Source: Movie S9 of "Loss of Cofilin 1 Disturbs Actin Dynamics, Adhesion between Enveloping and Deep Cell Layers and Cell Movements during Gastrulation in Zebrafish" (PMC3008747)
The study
The authors use antisense morpholinos (MOs) to knock down cofilin 1 (cfl1), an actin-severing and depolymerizing protein, in zebrafish embryos and examine cell movements during gastrulation.

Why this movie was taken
It is one of a set of four transplants combining control or knockdown donor cells with untreated or knockdown hosts. Donor embryos received tetramethylrhodamine-dextran (red, fills the donor cells) plus a MO; their cells were moved into hosts at about the sphere stage. Host cells are unlabelled and appear black. By its caption, this movie shows control (standard MO) donor cells in a cfl1 MO-injected host; the main text numbers the set differently and would make it cfl1 MO donor cells in a control host, so the pairing is not fully certain. Only transplanted cells undergoing epiboly (spreading toward the vegetal pole) were chosen. Single-panel confocal movie, stated as 10 min at 15-s intervals, although the file has about 61 distinct frames. Printed scale bar 25 µm; no clock.

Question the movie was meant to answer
What shapes, surface activity and movement do the labelled donor cells show in this host?

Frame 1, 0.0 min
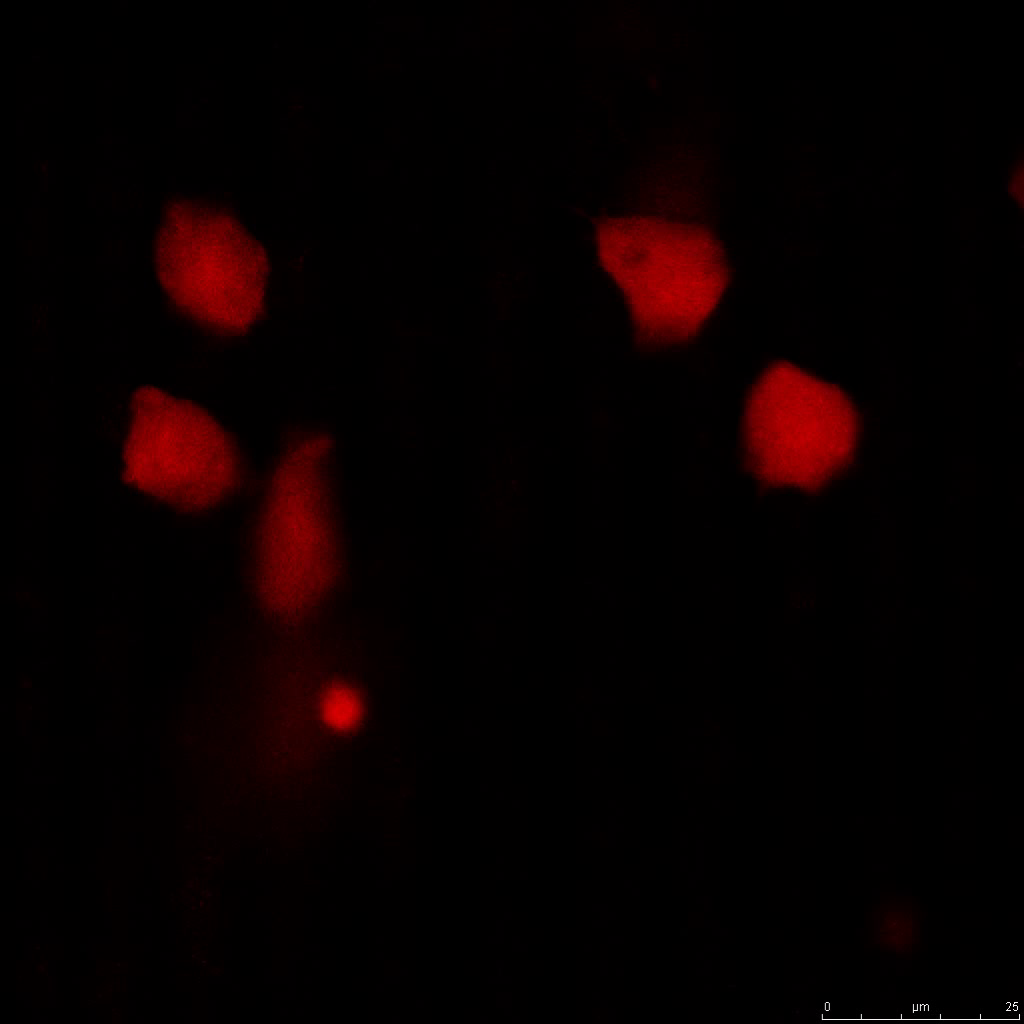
These are deep blastoderm cells in a gastrulating zebrafish embryo, scattered donors wedged among unlabelled host neighbours that fill the dark space. During epiboly, such cells spread toward the vegetal pole by intercalating and crawling over one another, gripping through cadherin adhesions while cortical actin and myosin set their shape. Cofilin 1 severs and depolymerizes old actin filaments, recycling monomers. Without it, protrusion and cortical tension should both suffer, but in which direction varies: in confined melanoma cells cofilin-1 loss softened the cell, and combined loss with its relative ADF thickened cortical actin and left blebs that often failed to retract (PMC8253594), whereas in carcinoma cells combined loss raised actomyosin tension (PMC4678118). The transplant asks whether behaviour depends on the donor cell's own cofilin or on its surroundings. By the caption these are control donors in a cofilin-depleted host, but the text would reverse this, so I leave the pairing open.

At the start, the dextran-filled donors are intact and mostly separate, about 15 µm across. Most are polygonal with blunt corners, probably moulded by contact with unseen hosts, and one is elongated to roughly 23 µm. A fine process extends from a corner of one angular cell, and small projections mark another's margin, but no large round blebs stand out. The dark spot in the angular cell excludes dextran and may be a vesicle or yolk granule. The 5 µm bright sphere may be a cell fragment or the cap of a cell mostly outside the optical section. Movement cannot yet be judged.

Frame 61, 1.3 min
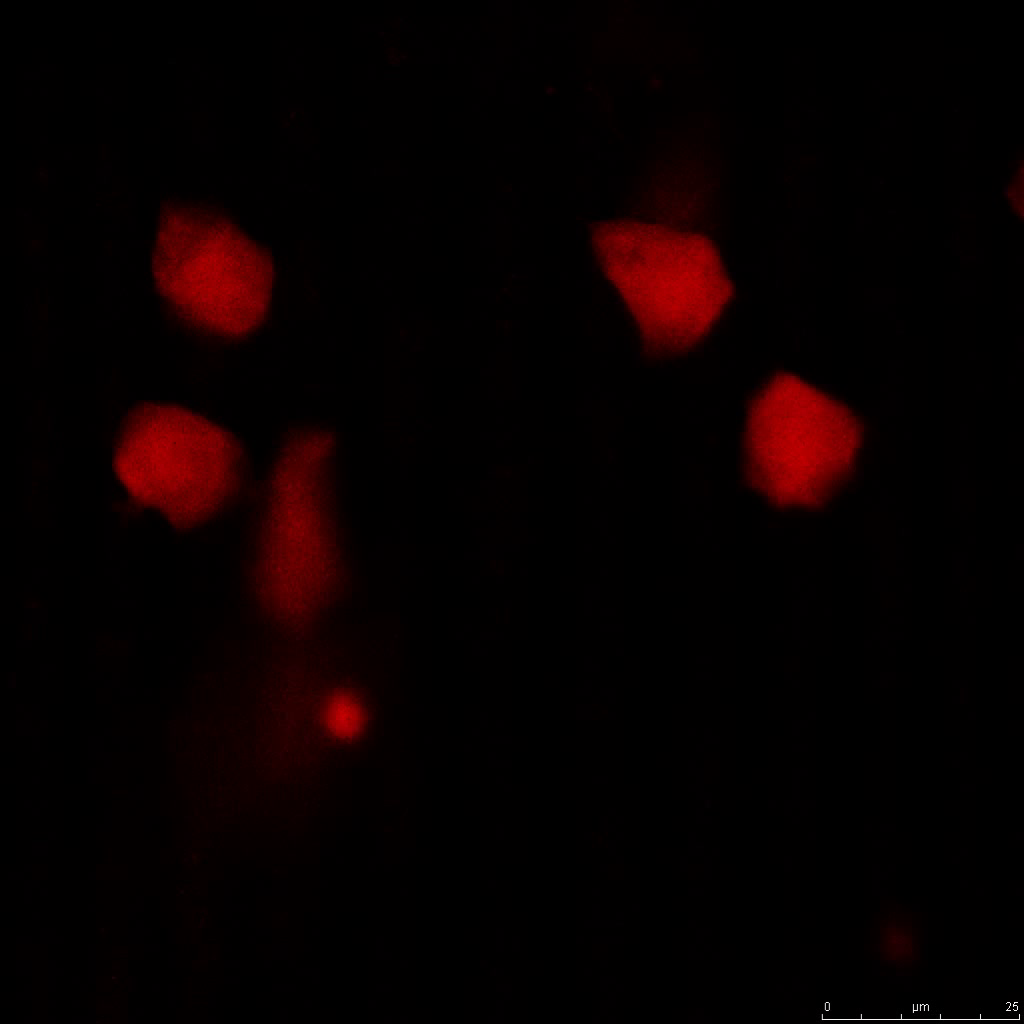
The donors are reshaping their edges within tens of seconds while travelling slowly, so their cortical actin is still being rebuilt quickly. The clearest case is the rounded cell beside the elongated one. It first draws in the small knob on its outer shoulder, about 2 µm high, then by about 0.7 min pushes out a blunt, angular corner 1–1.5 µm high at its lower margin, which persists. From about 1.0 min it also sends a faint, thin process out of the same flank, about 3 µm long by 1.2 min. The corner is not a smooth hemisphere, so I favour a small actin-driven protrusion or a pull on a host contact over a pressure-driven bleb, though a shift through the optical section could contribute. The donor above it raises a similar pointed corner at 0.7–1.0 min and has flattened it by 1.3 min.

The two donors on the other side stay polygonal with sharper corners, probably from tension at unseen contacts, and the fine process on the angular one fades to a trace.

The lower polygonal donor and the faint distant donor shift about 1.6 µm the same way, the rounded cell and the bright sphere 1–1.4 µm, and the donor above the rounded cell only about 0.7 µm, while the elongated cell hardly moves. Shared tissue flow or slight drift could explain part of this, so independent migration is not established.

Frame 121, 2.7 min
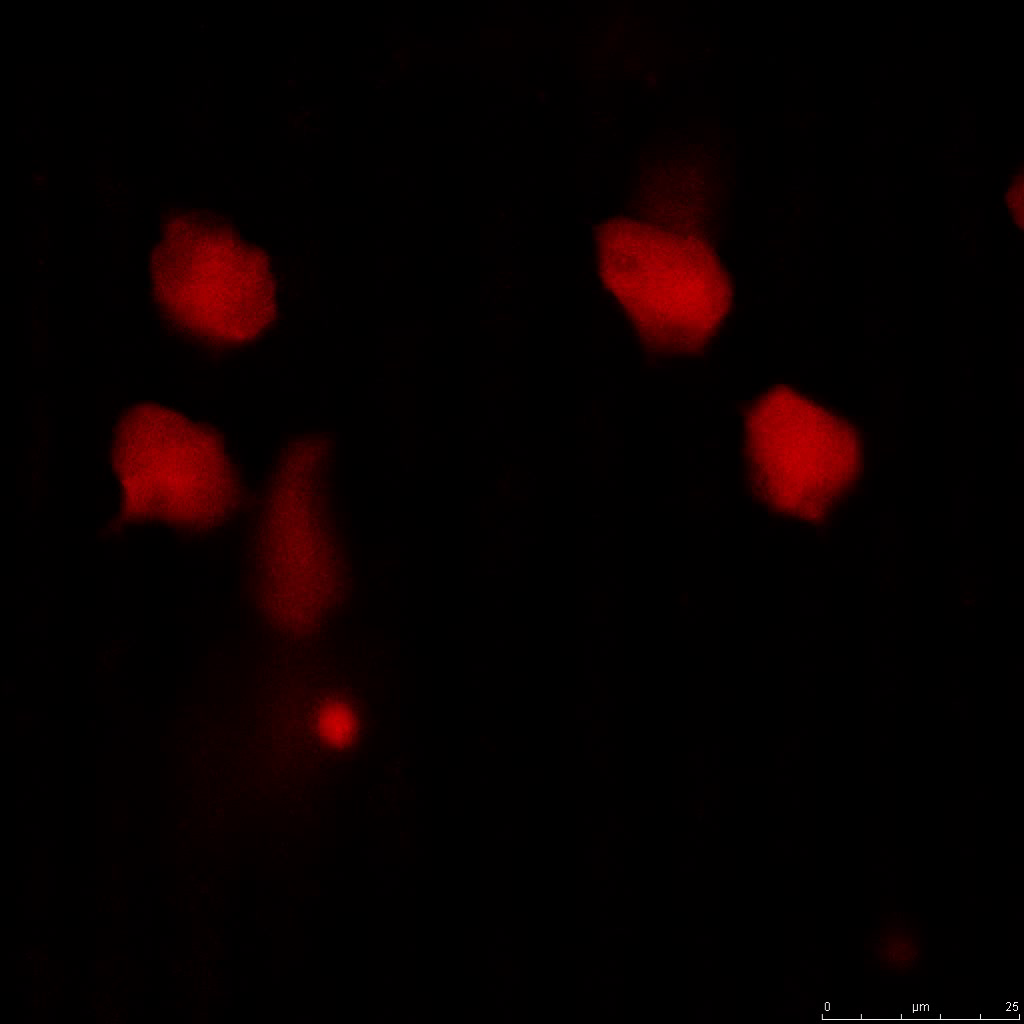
The rounded donor is extending the thin process on its outer flank and filling its base, probably by combining actin-driven extension with adhesion to an unseen host cell. The process lengthens from about 3 µm to about 5 µm by 2.3 min, while cytoplasm fills the notch between it and the neighbouring blunt corner, which disappears into the broadening side by about 2.0 min. By 2.7 min this side is a broad base drawn into a thin tip, with a concave flank that suggests tension. Part of the lengthening could come from the process entering the optical section.

Late in the interval, the donor above it gains shallow lobes about 1 µm high. These could be small blebs or cortical ruffles; none is a large, detached-looking hemisphere. The angular donor's sharp corner blunts from about 2.0 min, consistent with a relaxed or released contact.

Several donors and the bright sphere shift about 1–1.5 µm in one direction, while the rounded body moves a little under 1 µm. Shape change therefore still outpaces net migration.

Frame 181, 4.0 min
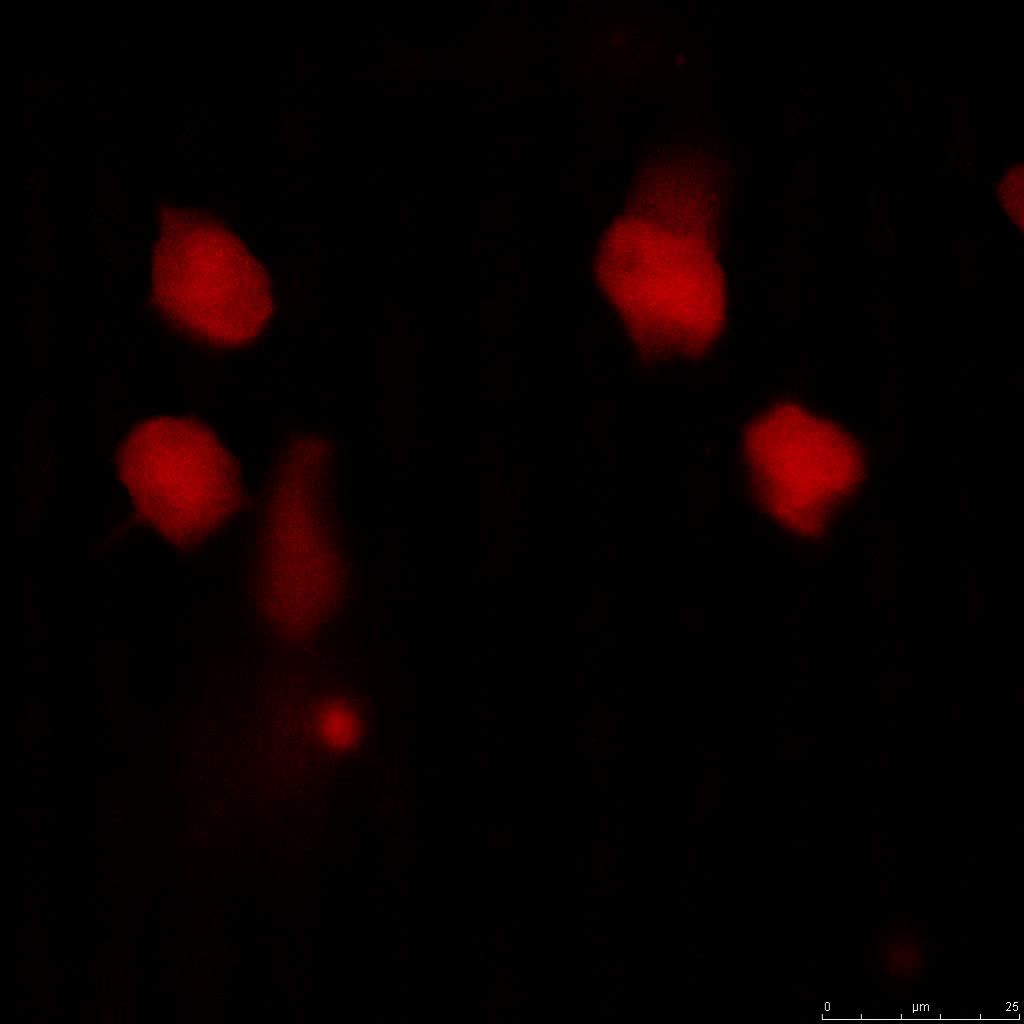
The rounded donor is withdrawing cytoplasm from its tapered side while staying joined to something beyond it. The broad base shrinks between 2.9 and 3.6 min, leaving a smoother body trailing a faint strand 5–6 µm long that does not shorten as its base empties. This looks like cortical contraction around a persistent adhesion, with the strand acting as a retraction fibre, though a thin protrusion is possible.

The donor above smooths its shallow lobes and keeps one pointed corner, so those lobes were short-lived, and none grew into a large bleb. Across the group, the lower polygonal donor draws one end into a blunt lobe with a concave flank and shifts about 1.6 µm toward that end. The rounded body moves about 1.4 µm, partly the same way and partly toward the elongated cell and away from its strand, while the elongated cell, the bright sphere and the donor above move only about 0.1–0.5 µm. Uniform drift cannot explain this difference, so the lower polygonal donor is moving relative to other labelled cells.

The faint region behind the angular donor brightens by about half, probably as a neighbour or part of that cell enters the optical section.

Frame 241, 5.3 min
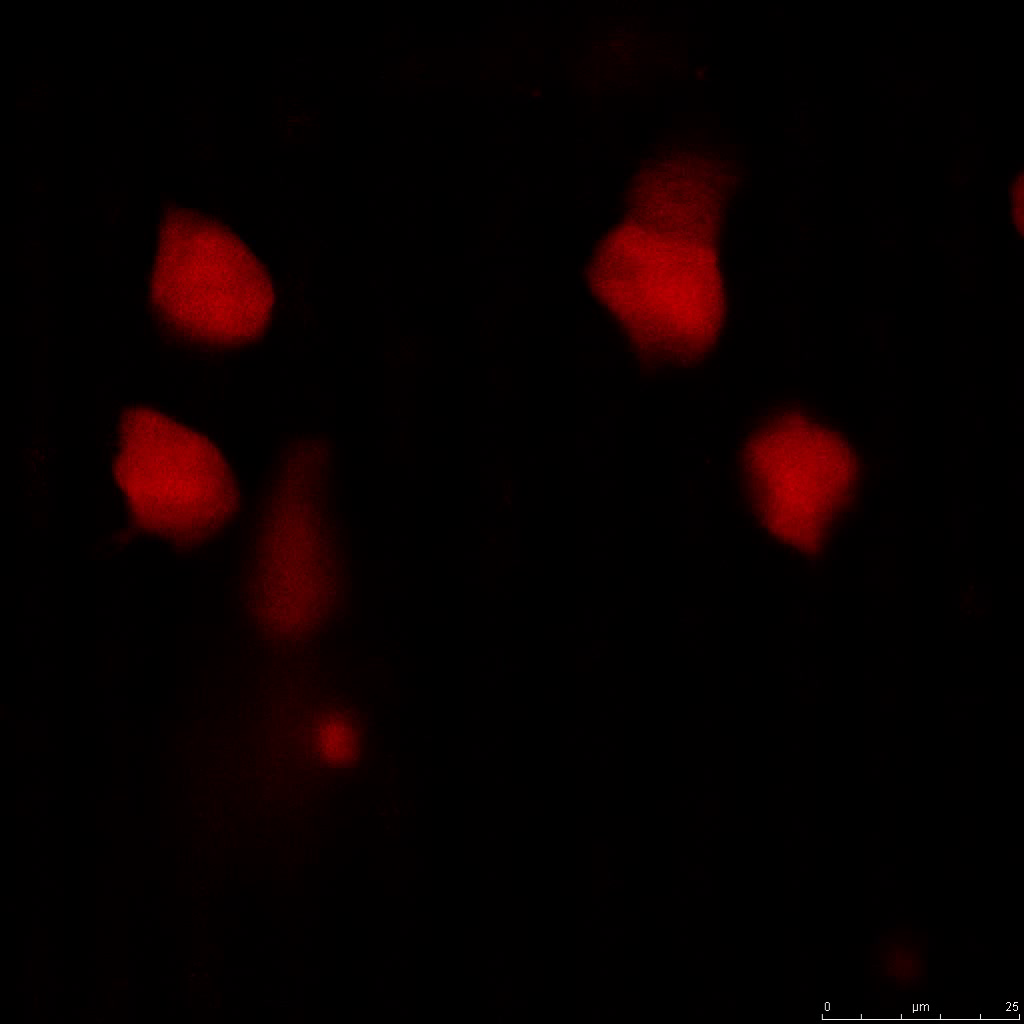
The rounded donor switches protrusive side, and its cytoplasm follows. Beside its strand, a rounded, dextran-filled lobe about 4 µm high swells from the flank between consecutive images, within 10–15 s, at 4.3 min. No other labelled cell edge advances as far in one step. That speed and smooth outline make it the best bleb candidate so far, probably cytoplasm pushed through locally weakened cortex, though a fast actin-driven lobe or entry into the optical section cannot be excluded without a membrane or actin marker. The strand is shortened or overrun as the lobe swells, but its faint outer end stays visible, so the attachment was probably not lost. By 4.7 min the lobe has merged into a broad shoulder over a concave notch. This then shrinks, leaving a small knob on the outer flank, while the cell draws out a blunt, tapered corner about 2 µm high on its upper side from 5.2 min and loses its small point toward the elongated cell. The strand meanwhile emerges again at its old site, about 4 µm long.

The cell's centre shifts less than 1 µm, so this remodelling again yields little travel. The lower polygonal donor loses its concave flank, becomes teardrop-shaped and moves about 1.5 µm toward its tapered end; the bright sphere moves similarly, so shared tissue flow may contribute.

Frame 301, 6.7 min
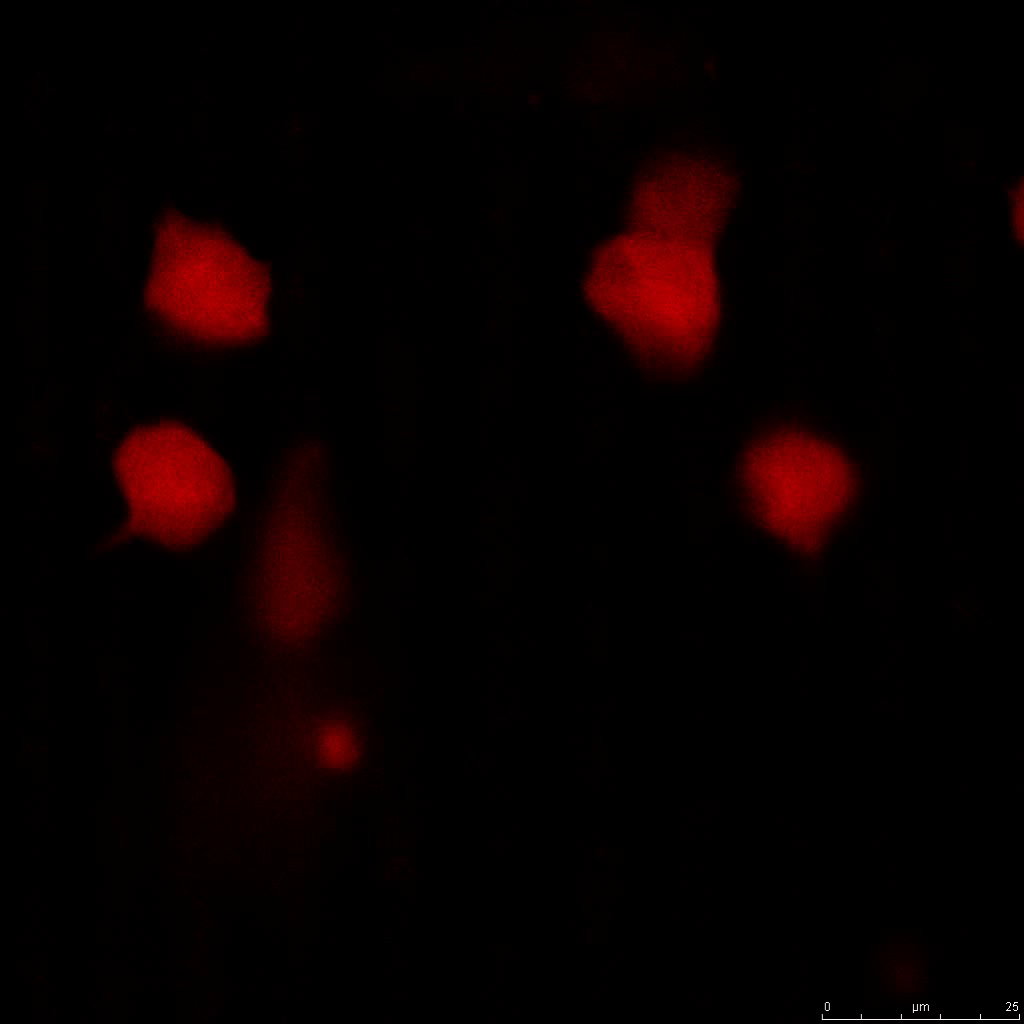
The rounded donor abandons its newest protrusion and rounds up, keeping its older attachment. The blunt upper corner shrinks to a faint tip by 5.8 min and is gone by 6.0 min, probably as its actin support disassembles and cortical contraction pulls the cytoplasm back. As it retracts, the lower end tapers briefly at 5.7 min and a low bump, about 1 µm, appears on the side facing the elongated cell at 6.0 min. Meanwhile the strand on the opposite flank lengthens from about 4 to 6 µm between 5.3 and 5.5 min and straightens, and by 6.7 min it joins the body through a small cone, as expected under tension. Because it stays at the same site while the body changes shape around it, a lasting contact is more likely than a new protrusion, though part of the lengthening may be the strand settling into the optical section.

The donor above turns its smooth, convex side into two small points with a concave edge between them, mostly after 6.2 min. This fits pulling at discrete contacts or small actin protrusions better than blebbing. The lower polygonal donor rounds up, leaving a narrow tip.

No large round bleb appears, and cell bodies shift only about 1 µm or less: edges remodel without clear migration.

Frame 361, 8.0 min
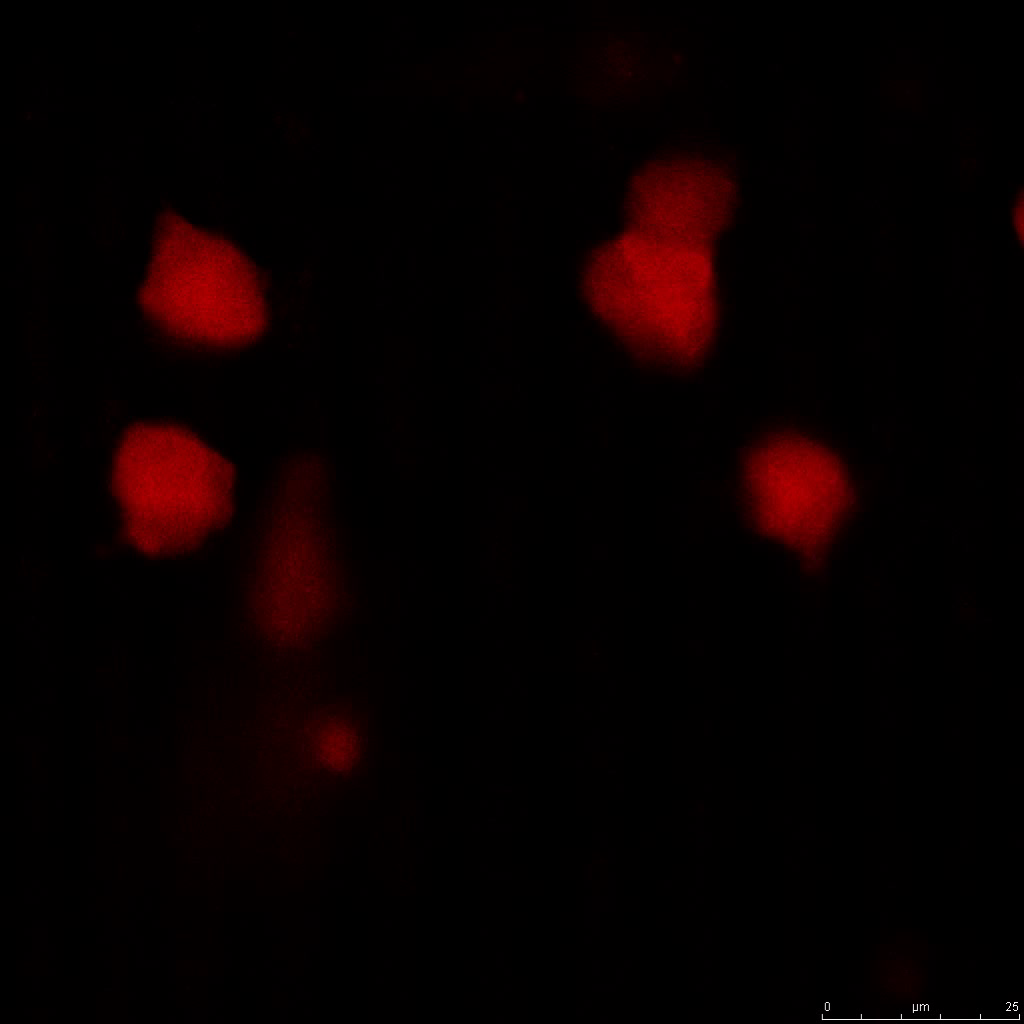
The rounded donor thins its older attachment and puts out a short-lived protrusion elsewhere, again without travelling. The small cone joining its strand to the body shrinks after 6.9 min, and by 7.3 min most of the link has dimmed to a barely visible bridge, with a brighter speck where the strand's far end had been. The strand probably thinned to below the resolution of the section or tilted partly out of it; a true break cannot be shown, because faint signal still bridges most of the gap and the speck keeps its place beside the cell. At about the same time, from 7.2 min, the cell raises a blunt corner about 1.5 µm high on its opposite, upper side and sharpens the flank facing the elongated cell. The upper corner has sunk back by about 7.8 min. Its angular start suggests actin-driven protrusion or contact pulling more than blebbing.

The donor above blunts one of its two points while keeping its longer corner. The lower polygonal donor draws its tip into a narrow tail: the tip advances about 1.5 µm, the body less than 1 µm, so the tail is extending or being pulled rather than simply carried by the cell. No large round bleb appears.

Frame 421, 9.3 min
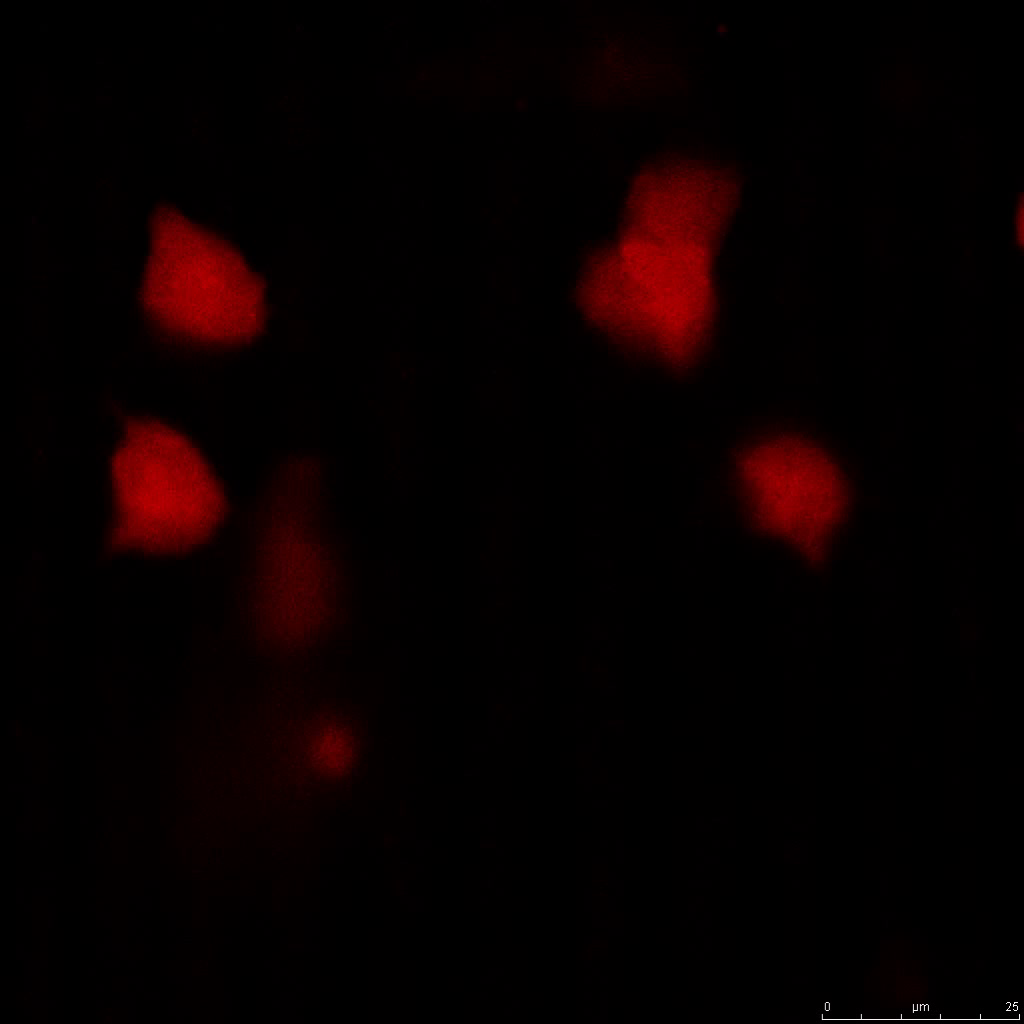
The rounded donor is probably being held at two sites and stretched between them. It first smooths out its lower lobe, then by 8.7 min a tapered cone joins the body to the speck at the old strand site, as cytoplasm refills the link; cone and strand together reach about 5 µm from the body. From 8.8 min a second corner rises on the same side, about 1–1.5 µm high, with a faint wisp beyond it. By 9.3 min the flank between them is nearly straight and the opposite side narrows to a blunt wedge, as expected if adhesions hold the corners while actomyosin tenses the cortex. Actin-driven protrusion could have started either corner, and nothing here reports adhesion or tension directly.

The lower polygonal donor fills the base of its tail with cytoplasm, and the angular donor sharpens its lower end. The donor above keeps its long corner.

No large round bleb appears, and bodies shift about 1 µm or less, so this pulling still reshapes cells more than it moves them.

